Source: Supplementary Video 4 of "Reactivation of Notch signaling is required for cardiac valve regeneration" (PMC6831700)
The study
The authors use a drug-inducible genetic system to kill heart valve cells in living zebrafish, then follow the valves and the blood flow inside the heart. A Gal4 driver line makes valve cells produce the enzyme nitroreductase fused to mCherry; adding metronidazole (MTZ) to the water kills cells that carry the enzyme.

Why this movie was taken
It shows flow inside the heart of a gSAIzGFFD703A/UAS-E1b:NfsB-mCherry larva at 12 days post fertilization (dpf), treated with MTZ at 3 dpf, then washed and kept in drug-free water for about eight days. Its companion is an untreated 12 dpf larva. The supplement and main text give 12 dpf, but one figure legend cites this movie number for a 4 dpf embryo, so the age is slightly uncertain. Single greyscale transmitted-light view of the live animal; no fluorescent marker is shown. Frame interval and scale are not stated, and no clock is printed.

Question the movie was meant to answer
During each heartbeat, how does blood move through the atrioventricular canal (forward, still or backward) in a larva previously treated with MTZ?

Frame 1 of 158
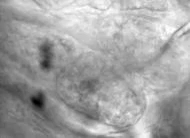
The heart of a zebrafish larva lies beneath transparent tissue, and blood cells supply the contrast in place of any label. A lobe packed with granular, refractile blood cells and a coarser, darker lobe beside it share one continuous thin outline, so together they are probably the ventricle, with the coarse lobe on its head side. The atrium is then probably the fainter, cell-filled space dorsal and tailward of it, crossed by a dark oblique band that looks like an overlying body-wall structure. The atrioventricular canal would lie where the two meet, near the inner end of that band. I assign these from outline and typical larval anatomy, so the wall movements will have to confirm them.

In a normal larva, the atrium contracts and pushes blood through the canal into the relaxed ventricle. The ventricle then contracts toward the outflow tract, and rising pressure shuts the valve leaflets, so little blood returns. Endocardium-derived cells build and maintain those leaflets. Here nitroreductase turned MTZ into a toxic product inside the driver-expressing valve cells at 3 dpf, and the larva then had about eight drug-free days. The movie therefore tests whether the canal is one-way again or still leaks during ventricular contraction.

The heart clearly holds blood at this instant, but a single frame cannot show flow direction, and the leaflets themselves are not resolved.

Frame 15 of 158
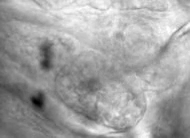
Blood is entering the ventricle, and the atrium begins to contract on top of that flow. From the first frames, cells just inside the ventricle, next to the presumed canal, stream inward and headward while the walls hardly move. From about frame 8 the cells in the dorsal part of the atrium start moving toward the canal, and by frame 13 those tailward of the oblique band join them. The stream inside the ventricle then fans out, and the ventricle's ventral wall and dorsal dome shift slightly outward. The surrounding pigment cells stay in place, so this is heart motion rather than the larva moving.

A gentle stream followed by an atrial push fits the two filling steps described in zebrafish embryos, early suction by the relaxing ventricle and then atrial contraction (PMC2773122). The rounded margins that sharpen around the atrium by frame 15 therefore mark a chamber starting to shorten, since its contents move toward the canal and not outward.

The opposite movements of the two chambers support the identities I proposed. Flow is forward here, although the band hides part of the canal and no single cell can be followed all the way across it.

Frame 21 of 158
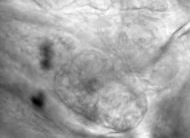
The atrium is in full contraction and drives blood forward into the ventricle. Atrial cells dorsal and tailward of the oblique band now converge from both sides on the canal, and the space they occupy shrinks. Inside the ventricle the incoming stream is at its fastest and spreads like a fan, the quickest cells covering roughly 1.5% of the ventricle's width per frame. The blood-packed lobe looks rounder because this stream fills it, and its border facing the canal sharpens.

The smooth dome beside the coarse lobe gains a clearer edge and moves outward together with the ventral wall. A bulbus should swell when the ventricle squeezes, so a dome that expands during filling is more likely the dorsal wall of the ventricle itself.

Muscle in the ventricle must still be relaxed to accept this volume, so pressure across the canal favours forward flow and the valve has not yet been asked to close. The leaflets remain unresolved, and cells are lost briefly where the band overlies the canal.

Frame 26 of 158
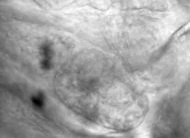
The atrium is completing its squeeze, and the ventricle stretches to take the blood. The dorsal part of the atrium narrows to a funnel whose tip points at the canal, with cell streaks lined up toward that tip. Meanwhile the ventricle's dome broadens and its tailward wall, steady until now, bulges outward. Chamber emptying on one side and enlargement on the other make forward flow the best reading, even though no cell can be traced through the canal itself.

The cells in the blood-packed lobe stretch into streaks because the incoming stream meets the far side of the ventricle and turns. On the head side they still travel inward, while along the tailward wall they curl back dorsally, so a recirculating eddy is forming inside the ventricle. That returning limb stays within the chamber and should not be mistaken for blood leaking into the atrium.

A dark oblique streak now separates the atrial funnel from the ventricle. It could be the canal wall or a leaflet, and I cannot tell which. The ventricle is not squeezing yet, so backflow is untested.

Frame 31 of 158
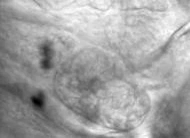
Forward filling is ending as the atrium approaches its smallest size and the ventricle its largest. The atrial wall still creeps toward the canal, but the cells inside have slowed. The ventricle's tailward wall and dome make a last outward movement, leaving the chamber about 6% wider than at the start, and its outline becomes a single smooth oval around both the coarse and the blood-packed lobes. This is strong support for treating the two lobes as one ventricle.

The cells in the blood-packed lobe round up and the streaks break into a granular mass. The jet has probably lost its drive, so its momentum is spent in a weakening eddy: headward cells still drift inward, while those along the tailward wall drift back dorsally.

The pale, streaky space between the ventricle and the oblique band narrows as the atrium finishes emptying. The ventricle shows no inward movement, so there is no ventricular pressure to push blood backward, and valve closure has not yet been tested.

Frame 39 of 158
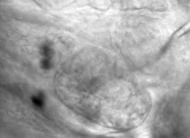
The heart pauses with the ventricle full and the atrium contracted. Ventricular width holds at about 6 to 7% above its value in frame 1, the dome and ventral wall are nearly stationary, and the atrial wall reaches its position closest to the canal by about frame 39. Cell movement falls to its lowest since filling began, both in the atrium and at the canal, so flow there is close to still. Pressures in the two chambers have probably come close to balance before ventricular muscle shortens.

Inside the ventricle, the remaining motion is the tail of the filling eddy. The arc around the main blood mass fades as its cells loosen, and cells along the tailward wall drift slowly dorsally. That drift runs within the chamber and weakens toward the canal, so it does not by itself show a leak.

The ventricle has not begun to contract. Stillness now shows only that filling has finished, and it says little yet about whether the leaflets can seal.

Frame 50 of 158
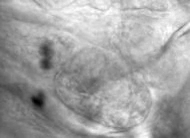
The atrium starts to relax while the ventricle is still full. From about frame 44 the atrial walls move back outward, and cells on both sides of the oblique band drift away from the canal. The ventricle's width is unchanged, although its ventral wall eases slightly inward. At the same time cells along the ventricle's tailward wall move dorsally toward the canal.

These movements are the first candidate for backflow, because both sides of the canal move in the atrial direction. They also have other explanations: the atrial wall can recoil and draw blood from the veins, and the canal ring may move with the heart. The drift is fastest along the ventricular wall and about a third as fast at the canal. A leak squeezed through a narrow opening should instead speed up there, so I see no backward jet.

The margin at the base of the oblique band becomes continuous with the ventricle's tailward wall, and its contents turn granular as the eddy disperses. The thin pale line near the dark patch at frame 50 is well inside the ventricle, so it is probably a blood cell or wall fold and not a valve leaflet.

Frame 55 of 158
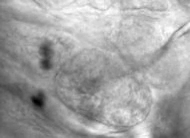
The ventricle begins to contract as the atrium springs back open. The ventral wall, which had barely moved, now rises clearly between frames 50 and 55, while the overall width and the headward margin still hold. The atrium expands at its fastest, its contents fanning away from the canal both dorsally and tailward. This is therefore the changeover from atrial to ventricular action, with no pause in either chamber.

Cells along the tailward side of the ventricle are carried toward the canal at about 0.5% of ventricular width per frame. This is the strongest candidate for backward flow so far, because the ventricle has started to push and leaflets normally need some movement of blood to swing shut. Even so, the motion shrinks to a small fraction of that speed at the canal and remains much slower than the filling stream seen earlier. Displacement of the wall and canal ring, or venous blood entering the relaxing atrium, would give a similar pattern.

A small leak while the valve closes is possible, but a strong regurgitant jet is not seen.

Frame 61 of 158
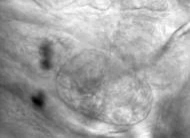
Ventricular contraction is spreading, and movement toward the canal fades. The ventral wall continues inward and the headward margin now follows, so muscle shortening is seen from two sides of the chamber while the pigment cells stay put. The tailward wall holds its outermost position, which suggests that contraction does not pull every wall in at once.

The atrium keeps enlarging, but more slowly than around frame 55. Cells along the tailward side of the ventricle still drift toward the canal, at about two thirds of the speed of the preceding frames, and at the canal the motion stays small. Rising ventricular pressure would strengthen a leak through an open valve, so this decline fits leaflets coming together. The leaflets themselves are not resolved, so closure is inferred from the cells.

The bright cluster near the ventral wall belongs to ventricular blood and moves inward with that wall. The dark band breaks up at its inner end as the atrium swells behind it.

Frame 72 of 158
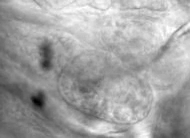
The ventricle is now ejecting toward the gills. Its headward margin and ventral wall move steadily inward and the dome begins to sink, so the chamber narrows slightly. Cells in the blood-packed lobe move dorsally and headward, gathering near the dark patch under the dome, where the outflow tract probably leaves the ventricle. From about frame 63 a narrow path running headward from there begins to flicker with passing cells, consistent with blood entering the outflow tract and ventral aorta.

The canal has become quiet at the same time. The earlier drift toward the atrium has gone: cells beside the canal barely move, and those in the atrium drift slowly within an enlarging chamber. A leaking valve should show its backward stream now, when ventricular pressure drives ejection, and none is visible in this plane.

The atrium continues to widen, most likely by venous return. The bright cluster still near the ventral wall and the dark streak above it reflect blood being rearranged inside the contracting ventricle.

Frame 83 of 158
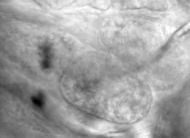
Ventricular ejection is in full course. The headward margin moves in further, the ventral wall stays raised and the dome sinks and blurs, so the chamber is about 6% narrower than when full. Cells from both ventricular lobes converge near the dark patch at the heart's base, and the path from there toward the gills carries far more cell movement than before contraction. Together these changes fit blood leaving through the outflow tract.

At the canal, cells remain nearly still, and the small drift that can be measured does not run toward the atrium. The atrium enlarges slowly and evenly, without an entering jet, so venous return explains it better than regurgitation. This supports a closed atrioventricular valve during the main squeeze, although a leak out of this plane could be missed.

The bright mass on the ventral wall spreads and shows curved streaks by frames 81 to 83. These lie inside the ventricle, where contraction and the turn toward the outflow would both curve the paths of cells.

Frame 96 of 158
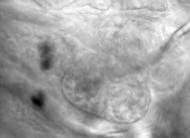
The ventricle keeps ejecting, and both of its ends are now drawn in. The headward margin continues inward, the tailward wall follows, and the chamber is about 9% narrower than when full. The dome fades because the dorsal wall has moved in and probably out of focus. Cells in the blood-packed lobe stream headward toward the heart's base, and the path toward the gills remains full of moving cells, so blood is still leaving through the outflow tract.

The rounder mass with curved streaks and a clearer edge, seen from about frame 92, is ventricular blood turning as it heads for the outflow. A thin line rising from the ventral wall beside it could be a fold of the contracting wall. The faint second contour inside the tailward wall could be thickening muscle or a layer of blood cells.

The canal stays quiet, with no stream into the atrium despite continued contraction. The atrium regains a full, rounded outline on both sides of the oblique band at a slow, steady rate, which fits venous filling behind a closed valve.

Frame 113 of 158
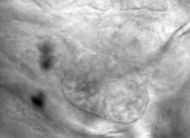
Ventricular contraction is reaching its end. The headward margin and ventral wall come to rest by about frames 105 to 113, while the tailward wall still draws in, and the ventricle is about 12% narrower than when full. The path toward the gills continues to carry moving cells, but less strongly than before, so ejection is tapering off.

Inside the ventricle the curved streaks are clearest near frame 99 and then give way to scattered, granular cells. As outflow weakens, the remaining blood loses its common direction and mixes. The second contour inside the tailward wall fades to a single edge, so a layer of blood cells is a likelier explanation than thickened muscle.

Cells on both sides of the canal are nearly still, and their slight drift does not run toward the atrium. The atrium keeps widening slowly. Since the ventricle is now close to its smallest, the absence of a backward stream through late contraction argues against a large leak, although the view covers one plane and cells cannot be followed through the canal.

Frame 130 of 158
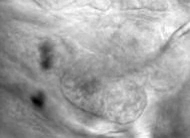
The ventricle passes from the end of contraction into early relaxation. Its headward margin, which had been moving inward, turns and shifts slightly outward, and its ventral wall eases back, while the tailward wall continues inward. The width therefore changes little, and the chamber is mostly changing shape or shifting within the pericardium. Movement along the path to the gills falls close to its resting level after about frame 120, so ejection has essentially stopped.

This is a second moment when a faulty valve could leak, but pressure in the ventricle should now be falling and no cells move into the atrium. At the canal there is only a faint drift toward the ventricle, too slight to call filling yet. The atrium remains large, ready to supply blood once ventricular pressure drops below its own.

Blood in the ventricle loosens, and cells beside the tailward wall now move ventrally with the easing wall. The second contour along that wall returns from about frame 119, so a real wall layer, such as myocardium beneath its outer covering, is again plausible.

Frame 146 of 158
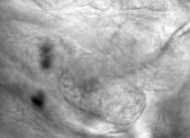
The ventricle is relaxing, and blood begins to move forward into it again. Its headward margin and ventral wall move outward, and the dome faintly returns above the dark patch. Cells near the canal, still until recently, drift toward the ventricle, most clearly from about frame 141. The atrium shows no contraction at this time and stays large, so the falling pressure of the relaxing ventricle probably draws the blood in, the early filling step that precedes the atrial push.

The tailward wall keeps moving slightly inward, so the ventricle's width hardly changes. Rotation or sliding of the heart may contribute, but the cell drift at the canal and the outward movement of two walls both point to filling. The blood-packed lobe looks rounder with curved streaks as new blood enters beside it.

No backward movement precedes this onset. The canal therefore goes from nearly still to forward without a second reversal, which is what a valve that stays closed through ventricular contraction would allow. Leaflets remain unresolved.

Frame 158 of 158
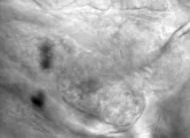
Early ventricular filling strengthens, and the heart returns toward the state in which the movie began. Cells tailward and dorsal of the oblique band move toward the canal, and cells just inside the ventricle move inward and headward, all in one direction and faster than before. The ventricle's headward margin and ventral wall shift outward and its width starts to recover, while the atrium is still not squeezing. Ventricular relaxation is therefore the likely drive, and flow through the canal is forward.

The blood in the packed lobe loosens into coarse clumps as incoming cells mix with those left from the last contraction. A thin oblique line that sharpens near the canal by frames 152 to 154 could be the wall of the ventricular inlet or a leaflet edge, though a fold turning through focus would look similar.

The last frame resembles the first more than it resembles the frames of full or contracted ventricle, so the recording spans about one heartbeat, slowed by high-speed capture. I saw no strong backward jet in any phase. The leaflets were never resolved, so this is evidence from cell movement and not a direct view of valve closure.

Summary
The movie spans about one heartbeat: the last frame approaches the first, and all phases appear in order. The ventricle is the whole ventral oval, including the blood-packed lobe, the coarse lobe and the dome, because these walls expand and shrink largely together. The atrium is the dorsal and tailward space crossed by the oblique band, and it moves in opposition. I identify the chambers from this timing and from a similar layout in the untreated 12 dpf companion.

Blood streams gently into the ventricle in frames 1 to 8. The atrium then contracts to about frame 30, and the ventricle widens by about 6%. A short pause follows. The atrium reopens from about frame 44, and the ventricle contracts from about frame 51 to frame 113, narrowing by about 12%, while cells move along a path toward the gills, most strongly in frames 70 to 100. The ventricle then relaxes, and early filling resumes from about frame 141.

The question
Blood moves forward through the canal in frames 1 to 30 and again from about frame 141 to the end, roughly 30% of the recording. It is nearly still in frames 31 to 43 and again from about frame 63 to frame 140, which includes most of ventricular contraction. The one uncertain window is frames 44 to 62, about 12%: cells on both sides drift in the atrial direction as the atrium reopens and the ventricle starts to squeeze. That drift weakens at the canal and is much slower than the filling stream, so it may be a small closing leak, recoil of the atrium and canal ring, or both.

No strong backward jet and no second reversal appeared. In the 4 dpf companion movies the authors' captions mark backward flow in about 6% of frames in the wild type and about 38% in the MTZ-treated embryo, where it occurs in two separate periods. This larva's pattern looks closer to the wild type, as expected if valve function has largely recovered. The evidence is limited: one larva, one plane, no resolved leaflets and a canal partly hidden by the band. The movie also cannot say whether ablated cells were replaced or how much damage this larva first had.

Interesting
The ventricle seems to fill in two steps, a gentle stream while the atrium is passive and a faster one when it contracts, as described in zebrafish embryos (PMC2773122). I am fairly confident. Tracking labelled red cells over several beats would measure each step's share and show whether valve injury alters it.

The small movement toward the atrium in frames 44 to 62 could be the last trace of incompetence or a normal part of closure. My confidence that it is true backflow is low. High-speed light-sheet imaging of leaflets and red cells, in treated and untreated siblings, would separate blood flow from wall motion.

Filling blood turns back along the tailward wall as an eddy inside the ventricle. I am moderately sure of the eddy, and it warns that returning cells there need not be regurgitation. It might also help bring leaflets together, as proposed for other hearts. Comparing eddy strength with leaflet timing would test this.

